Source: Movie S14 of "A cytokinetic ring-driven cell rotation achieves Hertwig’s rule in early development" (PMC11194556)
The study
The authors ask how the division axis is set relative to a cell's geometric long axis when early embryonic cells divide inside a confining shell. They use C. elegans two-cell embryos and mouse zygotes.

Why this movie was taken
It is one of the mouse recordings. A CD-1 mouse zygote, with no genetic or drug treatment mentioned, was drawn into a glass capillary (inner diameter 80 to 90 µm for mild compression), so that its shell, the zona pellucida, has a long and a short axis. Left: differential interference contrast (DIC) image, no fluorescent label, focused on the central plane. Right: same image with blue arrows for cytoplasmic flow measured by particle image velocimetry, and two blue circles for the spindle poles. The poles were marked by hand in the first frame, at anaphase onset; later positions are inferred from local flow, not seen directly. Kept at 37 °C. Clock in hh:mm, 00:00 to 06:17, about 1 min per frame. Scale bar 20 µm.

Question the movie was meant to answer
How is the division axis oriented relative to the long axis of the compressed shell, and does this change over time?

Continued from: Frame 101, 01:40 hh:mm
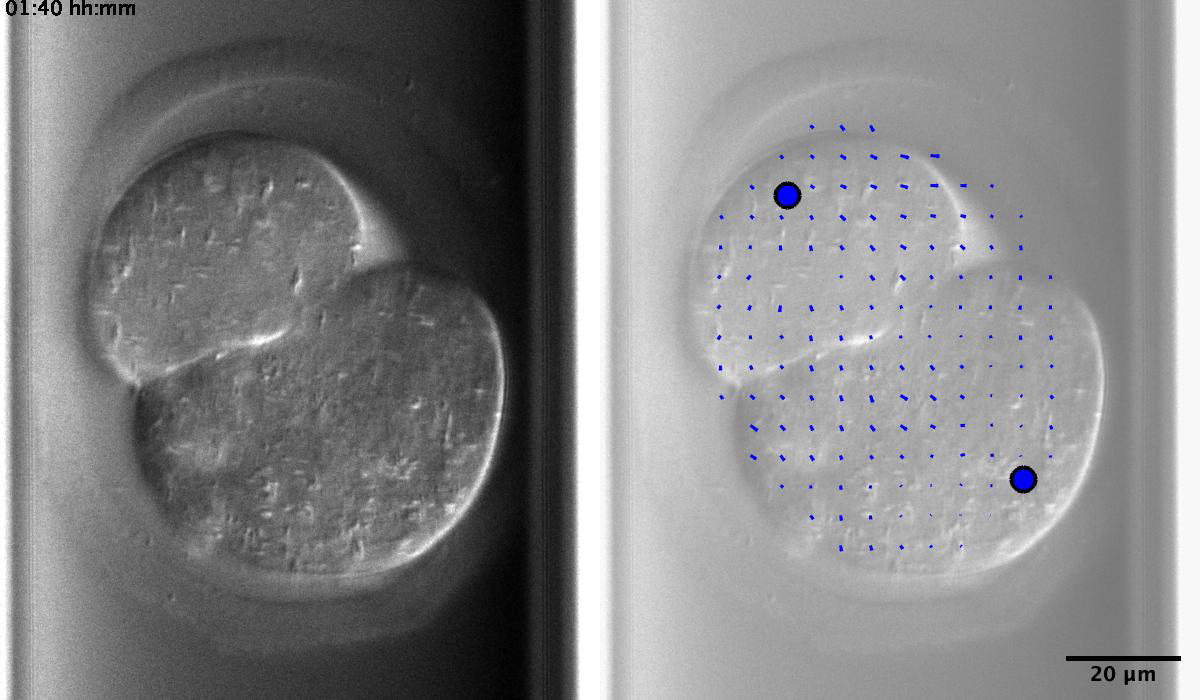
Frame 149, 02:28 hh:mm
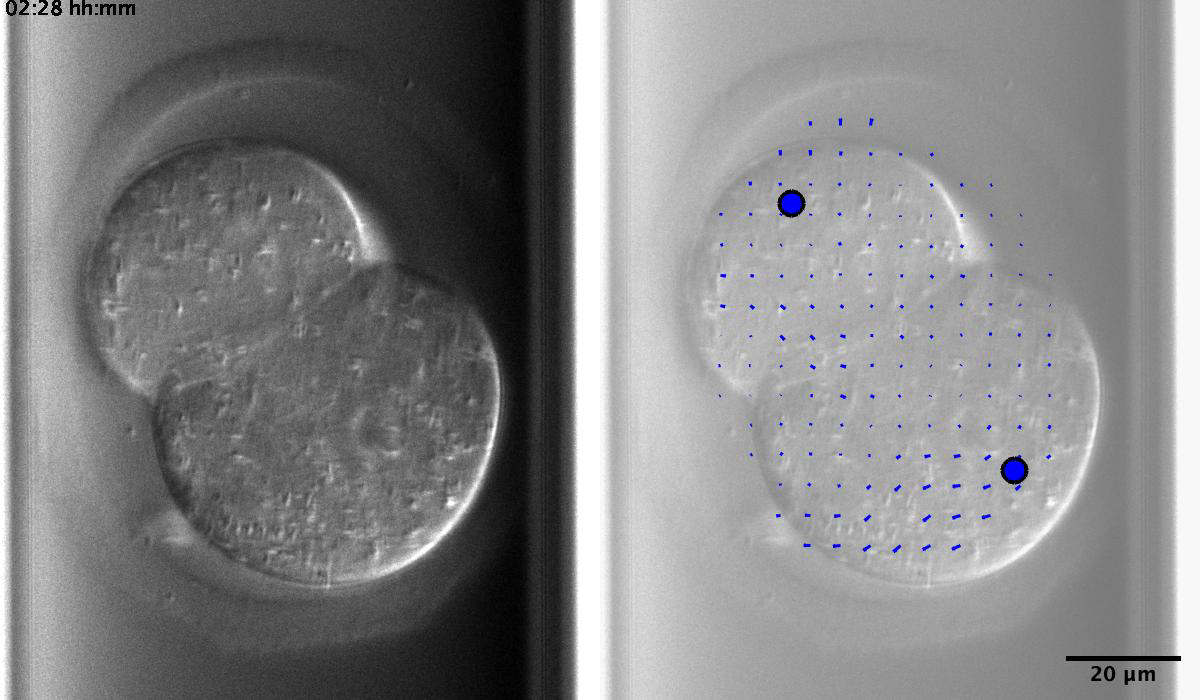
The two blastomeres stop turning toward the long axis in this plane and settle into a rounder, oblique pair. The inferred poles stay about 40° from the long axis for 48 minutes, and granules across the cells turn back by about 2°, mostly by 02:00, so the pair is at rest or slightly recoiling. Flow changes direction from frame to frame, with no lasting swirl. The inferred poles move closer, from about 64 to 60 µm, as both points drift inward with the cytoplasm. The polar-body-side blastomere meanwhile draws in its side and narrows from about 64 to 59 µm. Cortical tension probably drives this rounding, and the cleft on that side opens.

The sharp contact line fades by 01:56, leaving faint overlapping edges. The contact has probably tilted relative to the focal plane, so the blastomeres overlap in depth; fusion is unlikely, because both clefts persist. Some rolling may therefore continue unseen. A granular body, probably the smaller polar body, becomes distinct outside the rounding cell from 01:48.

A faint round body about 6 µm across appears in that blastomere from about 02:20 and persists to 02:28. It may be part of a re-formed nucleus or a nucleolar body coming into focus.

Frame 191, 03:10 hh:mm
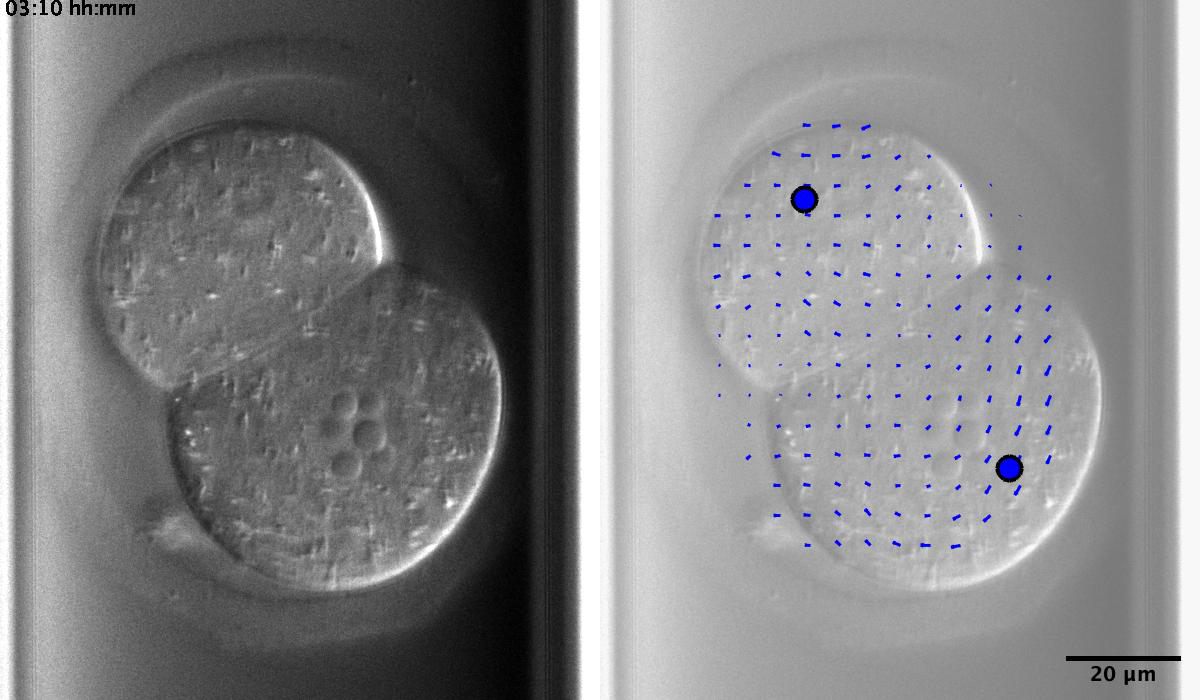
Each blastomere should now be in interphase, and the polar-body-side cell shows it: its nucleus reveals a cluster of about six smooth, round bodies, most about 4 to 5 µm across. The faint round body seen earlier was therefore probably the first of these nucleolus precursor bodies, the compact, homogeneous spheres known from early mouse embryos [PMC11065130]. A second shows faintly beside it by about 02:35 and all six by about 02:49, without visible fusion. The nuclear envelope is unclear, and no matching cluster is distinct in the sister.

The contact line sharpens again from about 02:49, supporting its earlier tilt out of focus and arguing against fusion of the cells. The farther blastomere also extends about 3 µm toward its end of the shell. The pair has probably rolled its axis back toward the focal plane, which would also bring more nuclear bodies into view, though they may still be maturing.

The inferred poles creep from 40° to about 37°, but the cleft-to-cleft line barely turns and granules rotate by only about 1°, so in-plane rotation is slight. The strong common flow at 02:35 probably reflects whole-embryo shift.

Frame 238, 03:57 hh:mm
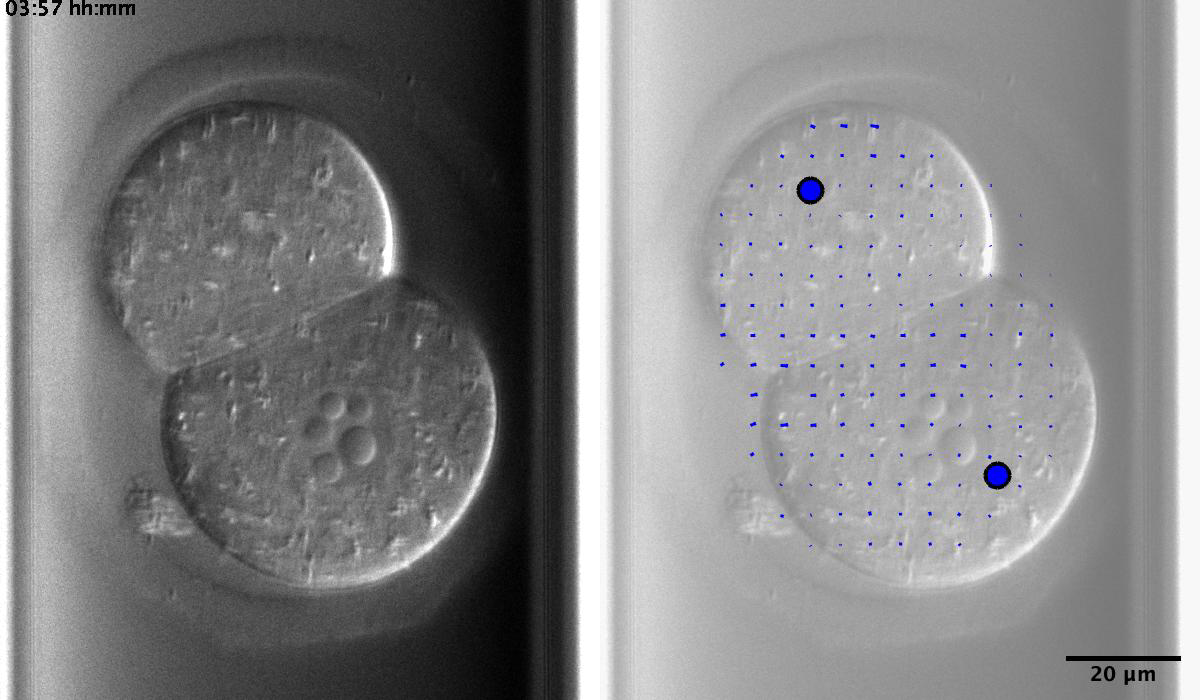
The blastomere pair is clearly turning toward the shell's long axis again. The inferred poles creep steadily from about 37° to 33°, while granules rotate by about 3°, the cell contact swings by about 8 to 9° and the smaller polar body shifts, all in the same sense. A line through the two cell centres is now only about 24° from the long axis, so the pair is better aligned than the inferred poles suggest, probably because those points have drifted within the cytoplasm.

The farther blastomere also reaches about 3 µm deeper into its end of the shell while its sister holds its end. With no furrowing and no lasting swirl, slow relaxation against the elastic shell is the likelier driver, though some rolling may contribute.

In the polar-body-side nucleus, two nucleolus precursor bodies fuse. The largest, about 5.5 µm wide, touches a smaller neighbour of about 4 µm; between 03:51 and 03:52 the pair becomes one sphere about 6.5 µm wide lying between their old positions, leaving five bodies. That size matches their summed volumes, as expected if two liquid-like droplets merge; isolated oocyte nucleolus-like bodies also fuse on contact in other work [PMC11065130]. The sister still shows no matching cluster.

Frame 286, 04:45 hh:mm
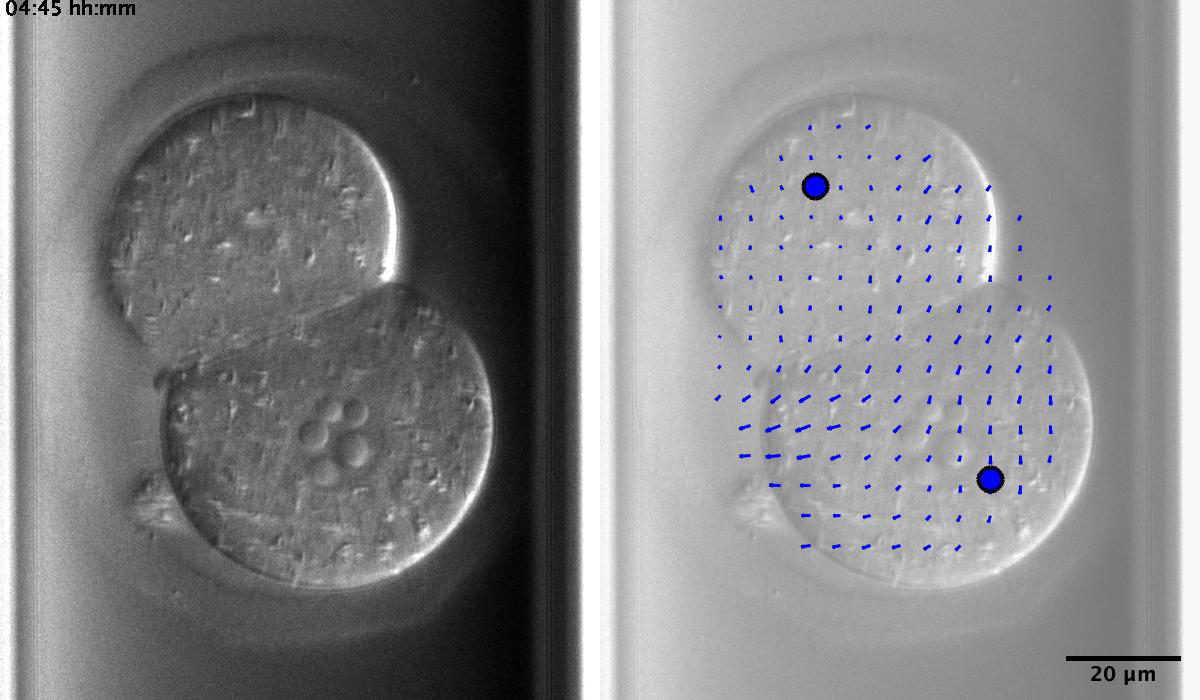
The blastomere pair is still relaxing toward the shell's long axis, but more slowly. The inferred poles turn from about 33° to 31° in 48 minutes, against 4° in the previous 47, and stay about 60 µm apart. The cells follow by a similar small amount: their contact, the line through their centres and their granules each turn by about 2°, while the farther blastomere reaches 1 to 2 µm deeper into its end of the shell. Flow varies between frames with no lasting swirl, so slow elastic settling still fits better than active turning.

The contact broadens from a fairly sharp line into a faint, doubled band, while both clefts remain. It has probably tilted again, so the pair may be rolling slightly in depth. A small dark body appears at the polar-body-side cleft from about 04:05; it could be polar-body material coming into focus.

The polar-body-side cell remains in interphase: five nucleolus precursor bodies persist, the largest being the product of the earlier fusion, and no further fusion is visible. The sister still shows no matching cluster, probably because its nucleus lies out of focus.

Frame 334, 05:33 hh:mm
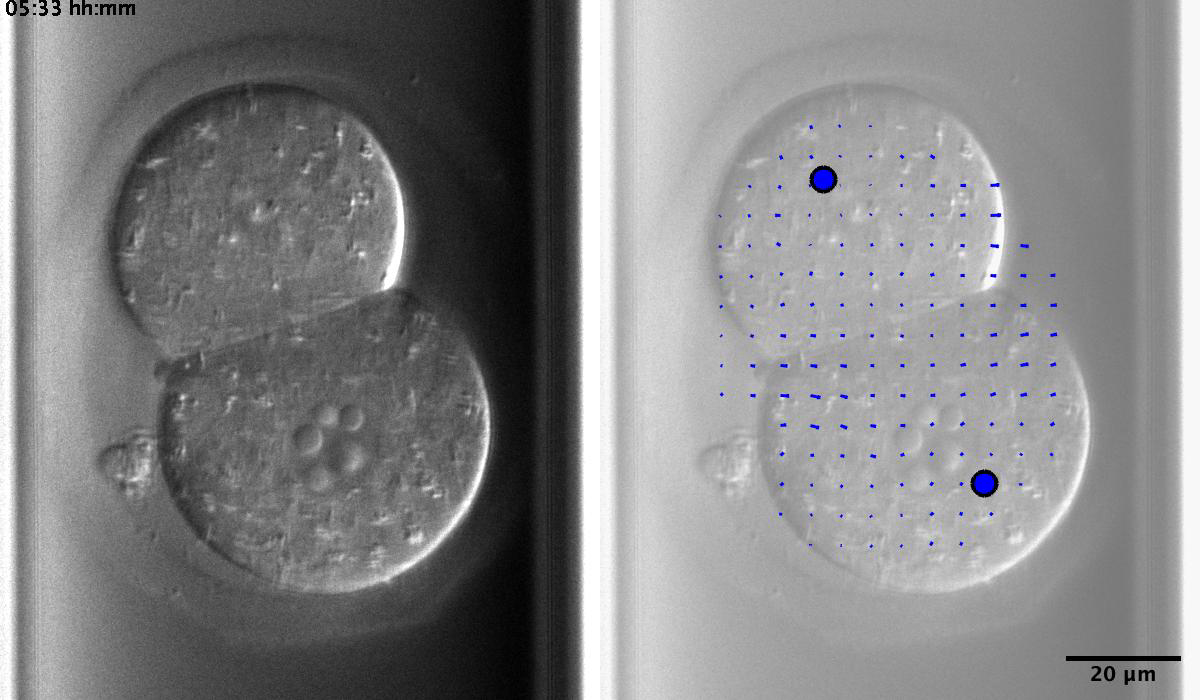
The blastomere pair keeps relaxing toward the shell's long axis, and the cells again turn with the markers. The inferred poles creep steadily from about 31° to 28° while staying about 60 µm apart, and the cell contact swings by roughly 4° in the same sense. The line through the cell centres is now about 18° from the long axis. The farther blastomere does most of the moving, shifting sideways and about 2 µm deeper into its end of the shell while its sister nearly holds still. With variable, lastly weak flow and no furrow, slow yielding to the elastic shell remains the likeliest driver.

The contact sharpens from its doubled band into a line again, so it has probably tilted back toward the focal plane. The granular polar body shifts several µm outward and toward the cleft, matching the sense of the turn, and a smoother rounded part comes into view, perhaps through rolling.

The polar-body-side cell stays in interphase, with five nucleolus precursor bodies and no further fusion.

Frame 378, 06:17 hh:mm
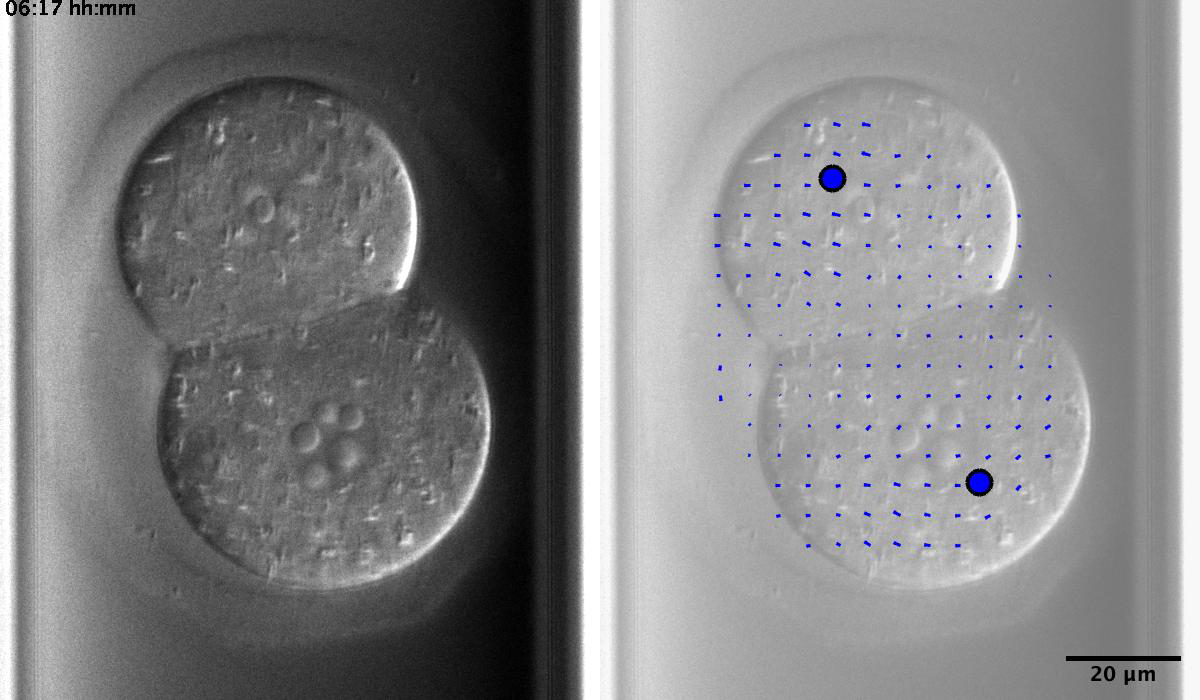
The blastomere pair is still creeping toward the shell's long axis as the recording ends. The inferred poles turn from about 28° to 26°, staying nearly 60 µm apart, and the contact swings by roughly 2° in the same sense, leaving the line through the cell centres about 16° from the long axis. The farther blastomere again does most of the moving, shifting sideways and about 1 µm deeper into its end. Flow is variable, and its strong, uniform phase near 06:02 probably reflects a whole-embryo shift. From a nearly crosswise start at about 70°, alignment therefore came mostly after anaphase onset: fast through furrowing and for about 14 minutes after the ring closed, then by slow, probably passive settling. It remains incomplete.

The granular polar body slides about 10 µm toward the cleft between 05:37 and 05:45, blurs from 05:40 and is gone by 05:48. The pair turns far less in that time, so this body probably moves loosely in the fluid beneath the shell and out of focus. The small dark body at the cleft also disappears by about 06:01, while the farther blastomere looks about 2 µm broader, so slight rolling in depth is possible. A round body about 5 µm across sharpens in that blastomere from about 05:55, probably a nucleolus precursor body, supporting the idea that this nucleus was out of focus. The polar-body-side cell keeps five such bodies, so both cells are probably in interphase.

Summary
The mouse zygote places its furrow by its spindle, and the dividing and divided cells then turn inside the shell, which probably drives the turn. At 00:00 the round cell's marked spindle lies about 70° from the shell's long axis. The furrow, probably an actomyosin ring, indents midway between the inferred poles by 00:09, cutting mainly from the side away from the polar bodies. The lagging side closes by 00:23, when the axis is at about 58°. Turning outlasts furrowing and is fastest after it: a swirl crosses both blastomeres at 00:27 to 00:37 as they rotate together, and the axis reaches about 49°. Turning then slows, reaching 43° at 01:06 and 40° by 01:23, and pauses there until about 02:28. As the blastomeres round up, nucleolus precursor bodies appear in the polar-body-side cell from about 02:20 and number six by 02:49, indicating interphase; two of them fuse at 03:52. Slow turning resumes and continues to about 26° at 06:17, probably as the cells settle against the elastic shell and each other. They may also roll in depth.

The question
The division axis starts nearly crosswise to the shell's long axis and turns toward it, but alignment is incomplete when recording ends. The inferred axis goes from about 70° (00:00) to 58° (00:23), 43° (01:06), 37° (03:10) and 26° (06:17). Late values trace cytoplasm rather than spindle poles, but the cells confirm the trend: their granules and contact turn the same way, and the line through their centres ends roughly 16° from the long axis. The movie therefore answers the question clearly for this embryo's orientation in the focal plane. It answers the cause only partly. In the study's companion recordings, an uncompressed zygote that also starts crosswise (81°) stays at about 84° for 79 minutes, while another slightly compressed one turns from 35° to 5°. This supports a role for the compressed shell, but these are single embryos, none is free of its shell, and out-of-plane rolling could hide some turning.

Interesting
1. The furrow cuts from one side, away from the polar bodies (00:09 to 00:17). The polar bodies or local cortex may delay the opposite side, and uneven closure may create torque. The asymmetry is clear in this plane; its cause is uncertain. Test: image myosin and RhoA activity in three dimensions, with polar bodies removed or moved.

2. The blastomeres resume turning after about an hour's pause, well into interphase. Continued rounding, slipping contacts or slow shell relaxation could release them. I am confident of the late turn, less so of its driver. Test: soften or remove the shell, inhibit actomyosin after cytokinesis, or block adhesion, while tracking cells in three dimensions.

3. The polar-body-side cell's six nucleolus precursor bodies become five when two touching ones merge within a minute (03:51 to 03:52) into a sphere matching their summed volume, as liquid-like droplets would. The sister shows at most one probable body, late, most likely because its nucleus is out of focus; unequal maturation is possible but weakly supported. Test: label chromatin, nuclear envelope and nucleolar protein in both cells, image through their full depth, and follow whether contact alone is enough for fusion.

